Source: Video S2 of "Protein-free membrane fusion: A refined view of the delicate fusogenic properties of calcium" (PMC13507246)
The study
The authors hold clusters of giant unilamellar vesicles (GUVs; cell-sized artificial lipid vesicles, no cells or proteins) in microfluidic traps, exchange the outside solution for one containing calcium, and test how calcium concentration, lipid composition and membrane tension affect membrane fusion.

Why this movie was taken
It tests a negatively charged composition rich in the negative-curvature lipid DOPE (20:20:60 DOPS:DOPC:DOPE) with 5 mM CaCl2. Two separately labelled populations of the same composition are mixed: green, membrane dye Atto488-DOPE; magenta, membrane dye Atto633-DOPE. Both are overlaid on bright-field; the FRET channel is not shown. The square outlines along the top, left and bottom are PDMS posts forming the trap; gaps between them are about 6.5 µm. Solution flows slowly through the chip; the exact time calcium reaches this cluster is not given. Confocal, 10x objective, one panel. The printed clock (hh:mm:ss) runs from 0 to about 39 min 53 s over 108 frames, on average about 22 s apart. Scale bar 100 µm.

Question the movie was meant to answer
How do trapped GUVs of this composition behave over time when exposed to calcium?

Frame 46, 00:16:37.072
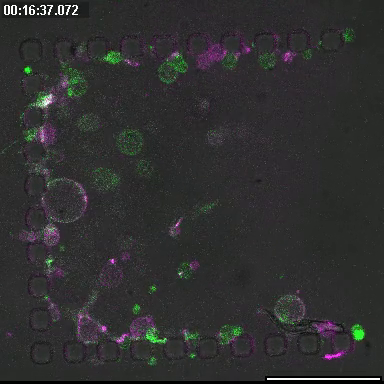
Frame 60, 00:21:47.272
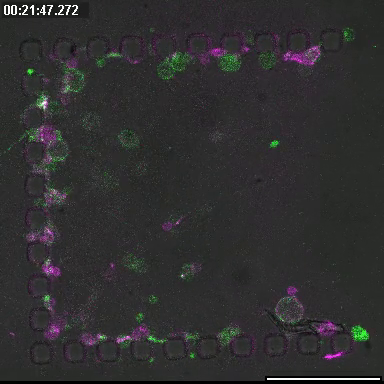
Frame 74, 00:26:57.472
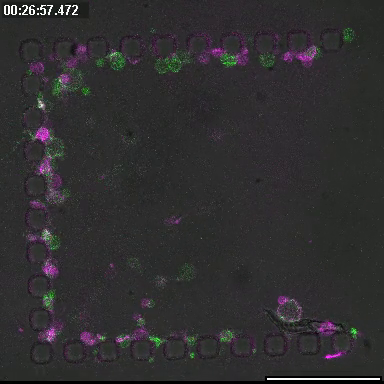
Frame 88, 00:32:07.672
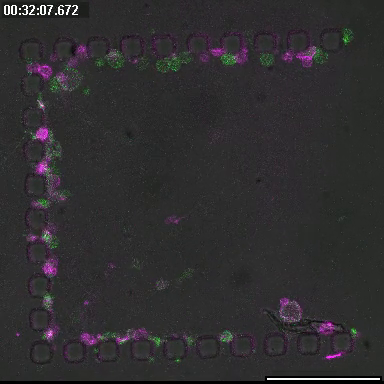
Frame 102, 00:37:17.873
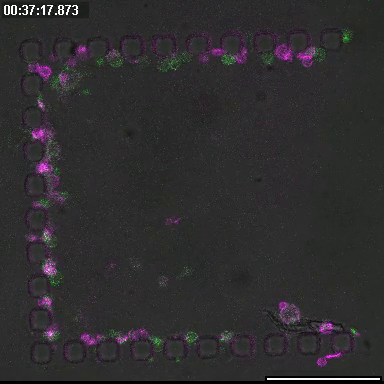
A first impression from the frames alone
A second fused vesicle starts to shrink at about the same time as the one by the fibre, without visible docking. Seen: the vesicle formed from two Atto488 vesicles by 13:39 keeps a ring roughly 23–25 µm wide to 20:18. It then narrows over 21:25–22:31, becomes a faint crescent by about 25:51 and is essentially gone by 29:10, without moving away. The notes do not follow its fate. The fibre vesicle begins narrowing at 21:02–21:25, far across the trap. Inference: the shared onset weakens the idea that docking of an Atto633 vesicle opened a leak there. A change in flow, calcium or osmolarity, or a drift in section depth, would explain both.

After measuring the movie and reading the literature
Two vesicles shrink together; neither was untouched
Two membrane bubbles about 200 µm apart did begin shrinking within the same 22 seconds, but the one said to be untouched had just been hit by a passing clump, other bubbles shrank at other times or kept their size, and another touched bubble did not shrink, so neither a shared cause nor touching is shown.

What could not be tested comes first: there is no pump log, z-stack or leak dye, and frames are 22 s apart. The cause of shrinkage is therefore untested.

The first reader saw a real event. The upper-left vesicle holds about 24 µm for five minutes, starts to narrow between frames 58 and 59 (21:03 to 21:25), reaches about 13 µm by frames 66-70 without moving off, and ends as a faint crescent by a dark speck. Diluting its image to 15 % contrast leaves the fitted size unchanged, so fading alone does not explain this. The vesicle by the fibre, about 200 µm away, steps from 30.2 to 27.1 µm in the same frame and falls more slowly to about 21 µm. Position and edge sharpness are steady once overlays are excluded; my first check had included the scale bar and was discarded.

The claim that one vesicle was undocked is wrong. At frame 57 a multicoloured cluster is joined to the upper-left vesicle's rim by a bright bridge, gone by frame 58. It cannot serve as an untouched control against docking as a trigger.

Nor does it prove the opposite. Two of three measured shrinking vesicles had a captured contact; the third, 40 µm from the upper-left one, shrinks from frame 62 with none. The corner vesicle gained three attached bodies over frames 61-65 and shows no comparable shrinkage by eye. The upper-left vesicle was still full size one frame after its contact. A contact trigger in those two cases is about as likely as not.

A trap-wide change is less likely but not excluded. Measured onsets are frames 59, 59 and 62, with a fourth possible at 51-54 on a poor fit; top-row and left-post vesicles keep their size by eye only, since automatic fits failed. The paper's cluster-size curve is smooth at 21 min.

I favour individual partial bursting or leaking in an unstable charged, PE-rich membrane (75 %). In Video S3, of a different composition, two of four measured vesicles also shrink in one shared interval, one of them isolated, so shared onsets occur without visible contact.

The paper reports pervasive bursting for this mixture (Fig. 4, Fig. S7) without following these vesicles. Partial bursting and long-lived pores in charged giant vesicles are known after electroporation (PMC8188222). What remains is a correction and a weak lead about brief contact, seen in one vesicle.

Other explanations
(1) Shared change in flow, calcium or osmolarity. For: same-frame onset about 200 µm apart, a third vesicle 66 s later, arrivals at frames 57-61. Against: several vesicles keep size by eye, rates differ, no clear pulse of passing material, smooth cluster-size trace. 15 %. (2) Focus or section drift. Against: repeated valid check is steady and vesicles do not change together; depth sensitivity is coarse. 5 %. (3) Bleaching or display threshold: explains the dimming and final invisibility of UL, not the diameter loss. 5 % for the shrinkage. (4) Within individual destabilisation (75 %): onsets coincide by chance and contacts are bystanders, 35 %; contact triggered both, 40 %.

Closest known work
PMC13507246 (source, opened): same movie, reports bursting; does not follow single vesicles shrinking. PMC8188222 (opened, passages only) is the nearest other paper: charged giant vesicles, after electroporation or detergent, collapse fully, burst partially, or keep long-lived submicroscopic pores. Same family of outcomes; there the trigger is a pulse or detergent and calcium stabilises. Left as new: only the gradual shrinkage of a few identified vesicles under calcium, with an uncertain link to contact. PMC10919074 and PMC9040846 seen as search abstracts only (charge asymmetry on poration; rupture under tension). Six searches of open-access titles and abstracts found no contact-triggered slow shrinkage under calcium.

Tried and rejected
Focus and drift check of a check: invalid, regions contained the scale bar or frame edge; replaced by a check with blur and shift controls. The Video S3 sharpness value in a check is constant for probably the same reason and is not used. First UL fit (annulus t-score) unstable once faint; replaced by a check. Fibre fits in checks were centred on the fibre and meaningless; a check's was spoiled by the docked magenta vesicle; chord width in a check is used. Fits and edge traces on top-row, left-post and corner vesicles failed. Annulus signal at (143,168) includes UL light and is not contact evidence.

